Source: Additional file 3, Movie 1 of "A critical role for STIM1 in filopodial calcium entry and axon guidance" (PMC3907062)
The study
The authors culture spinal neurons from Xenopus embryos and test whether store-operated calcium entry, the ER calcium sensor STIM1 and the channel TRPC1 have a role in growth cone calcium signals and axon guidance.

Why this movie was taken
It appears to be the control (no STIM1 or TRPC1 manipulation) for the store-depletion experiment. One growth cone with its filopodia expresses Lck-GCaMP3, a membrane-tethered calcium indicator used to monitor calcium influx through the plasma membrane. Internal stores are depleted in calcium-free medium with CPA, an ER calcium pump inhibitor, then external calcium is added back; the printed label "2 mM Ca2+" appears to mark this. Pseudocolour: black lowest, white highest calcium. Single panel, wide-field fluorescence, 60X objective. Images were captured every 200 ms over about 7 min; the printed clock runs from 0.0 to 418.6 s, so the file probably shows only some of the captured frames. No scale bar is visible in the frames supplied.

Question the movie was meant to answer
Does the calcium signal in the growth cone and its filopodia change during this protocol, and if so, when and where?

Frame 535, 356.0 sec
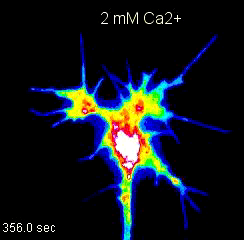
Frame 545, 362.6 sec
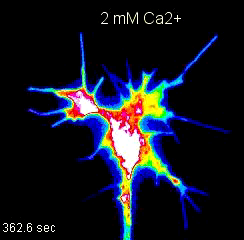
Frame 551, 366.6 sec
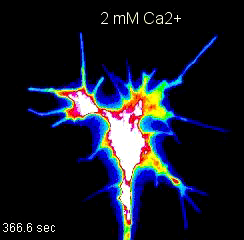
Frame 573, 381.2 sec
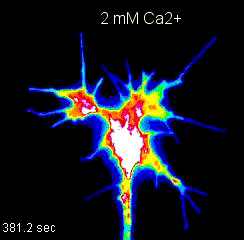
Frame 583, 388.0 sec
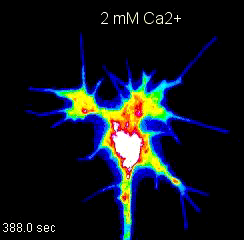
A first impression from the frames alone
One axonal site both starts the second axonal calcium rise and sits near the base of a filopodium that flashes later. Seen: at 362.6 s the bulge brightens abruptly, about 5 s after the left lobe restarts. Signal spreads both ways, reaching the stretch beside the core last. The bulge stays bright longest during clearing. The thin filopodium that arises close to it then brightens from its base outward at 388.0-390.6 s while the axon beside it is steady. The notes treated these as unrelated events. Inference: a filopodium-bearing spot on the axon may be a standing calcium-entry hotspot (clustered channels, an adhesion, an ER-plasma membrane junction, or a future branch site) that acts as a second pacemaker outside the growth cone. Alternative: the bulge is thick and probe-rich, so equal entry looks earlier there.

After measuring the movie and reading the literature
Axon swelling starts its own calcium rise
In one nerve cell a swelling on the axon behind the growth cone began one brief calcium rise that spread along the axon, but the side filopodium that flashed later grows from a different spot 2.5 micrometres away and was probably a separate event.

Three tests that the hotspot idea needs could not be run: original 200 ms frames, a calcium-insensitive membrane marker, and any test of cause. A fourth, whether filopodium and bulge share one place, came out against it.

What is seen is one event in one cell. The axonal rise starts at the bulge. One available frame earlier the axon is at baseline; at 362.6 s the bulge has gained 49% of its local starting level, against 22-23% immediately either side and 12% far down the axon. The rise then reaches both neighbouring stretches over about 2-3 s. Rows beside the core and the far axon both lag, so it did not visibly enter from either end. Brightness alone fits poorly, since rows of nearly equal baseline differ twofold. The left lobe had restarted 4-5 s earlier, so a relayed trigger is possible, and the core is saturated. Slow clearing at the bulge is exaggerated by saturation.

The filopodium leaves a separate node about 2.5 um closer to the core. It flashed 20-odd seconds after the axonal rise began, while the bulge stayed flat. The paper already reports filopodial entries independent of the growth cone, including starts near the base.

The bulge is not a fixed pacemaker on this evidence: an earlier, smaller axonal rise was largest in another stretch.

In the netrin-1 movie, 8 of 9 detected pre-netrin onsets at an axonal swelling were focal there, and the filopodial node beside it hardly changed. Evidence against full independence must be given too. Over the whole window that swelling correlates with the right filopodium (r=0.48, above every shift). One overlap causes this, with the filopodium rising about 5 s before the swelling; outside it the correlation is near zero and coincident onsets match chance. Axon at the image edge also brightens, so spread from outside the view is possible there. Three other movies, one cell each, show no comparable event.

Figure 3 plots this cell but only two filopodia and the growth cone centre. Figure 2 shows a bright axon after calcium re-addition but measures only the growth cone. Figures 4 and 5 and both supplements add no axonal event. Nearest opened paper is the source itself; the most relevant other paper could not be opened.

Best reading, about 70%: two separate local events. What remains is modest: an axonal swelling as the focus of a calcium rise in 2 of 5 cells viewed, cause untested.

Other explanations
(a) Standing hotspot shared by bulge and filopodium (first reader): about 10%. For: 2.5 um apart; flash starts proximally; one overlapping episode in the netrin-1 cell. Against: separate bases, about 27 s between onsets, no bulge change at the flash, and an earlier smaller axonal rise (frames 483-505) that appears at rows 230-238 (+1.8 at 485) and is largest at rows 204-208 (+2.6 at 503), not at the bulge.
(b) Optical: thick, probe-rich bulge makes equal entry look earlier: about 12%. For: bulge has the highest baseline of these axon bands; the right-hand flank shows only a weak gradient (0.37 of peak at the bulge, 0.26 at node rows). Against: rows of nearly equal baseline differ (7.14 rises 44%, 6.88 rises 22%). Needs a calcium-insensitive membrane marker; not available.
(c) Spread from the core or soma: about 6%. Against: rows by the core and rows 225-237 both lag. A fast electrical or diffusible trigger from the lobe remains possible.
(d) Movement, focus or splice artefact: under 2%; no duplicated frames, outlines unchanged.

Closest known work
Nearest opened: PMC3907062 (source), same cell: filopodial entries independent of the growth cone, some starting near the base. Left as new: a focal calcium rise starting at an axonal swelling.
PMC9414478 (opened): store depletion and re-addition with STIM1/TRPC1 and filopodia in non-neuronal cells; no axonal site in the passages read.
PMC2474798 (Hutchins and Kalil 2008; could not be opened; title seen): the title says localized calcium transients regulate outgrowth of axons and branches, so local axonal transients are probably a known kind. Content not tested.
PMC4889576 (search opening only): fast calcium transients in mature mouse axon shafts via voltage-gated channels.
PMC4061854 (search opening only): slow spontaneous calcium transients in growth cones.

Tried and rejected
Shared bulge and filopodium site: failed on position and timing. Standing pacemaker: earlier axonal rise largest elsewhere. Strict independence in the netrin-1 cell: my first rank correlation looked clean (0.09), a shift test on Pearson r did not (0.48); resolved to one overlapping episode. Clearing comparison down-weighted for saturation; core onset unreadable; a right-branch varicosity control was too quantised. No comparable axonal event in STIM1-DN or TRPC1-MO movies (largest rise 1.0 level) or the spontaneous control (1.4, growth cone shaft); one cell each, so no inference on mechanism. Could not run: 200 ms timing, membrane-marker control, saturation-free core onset.

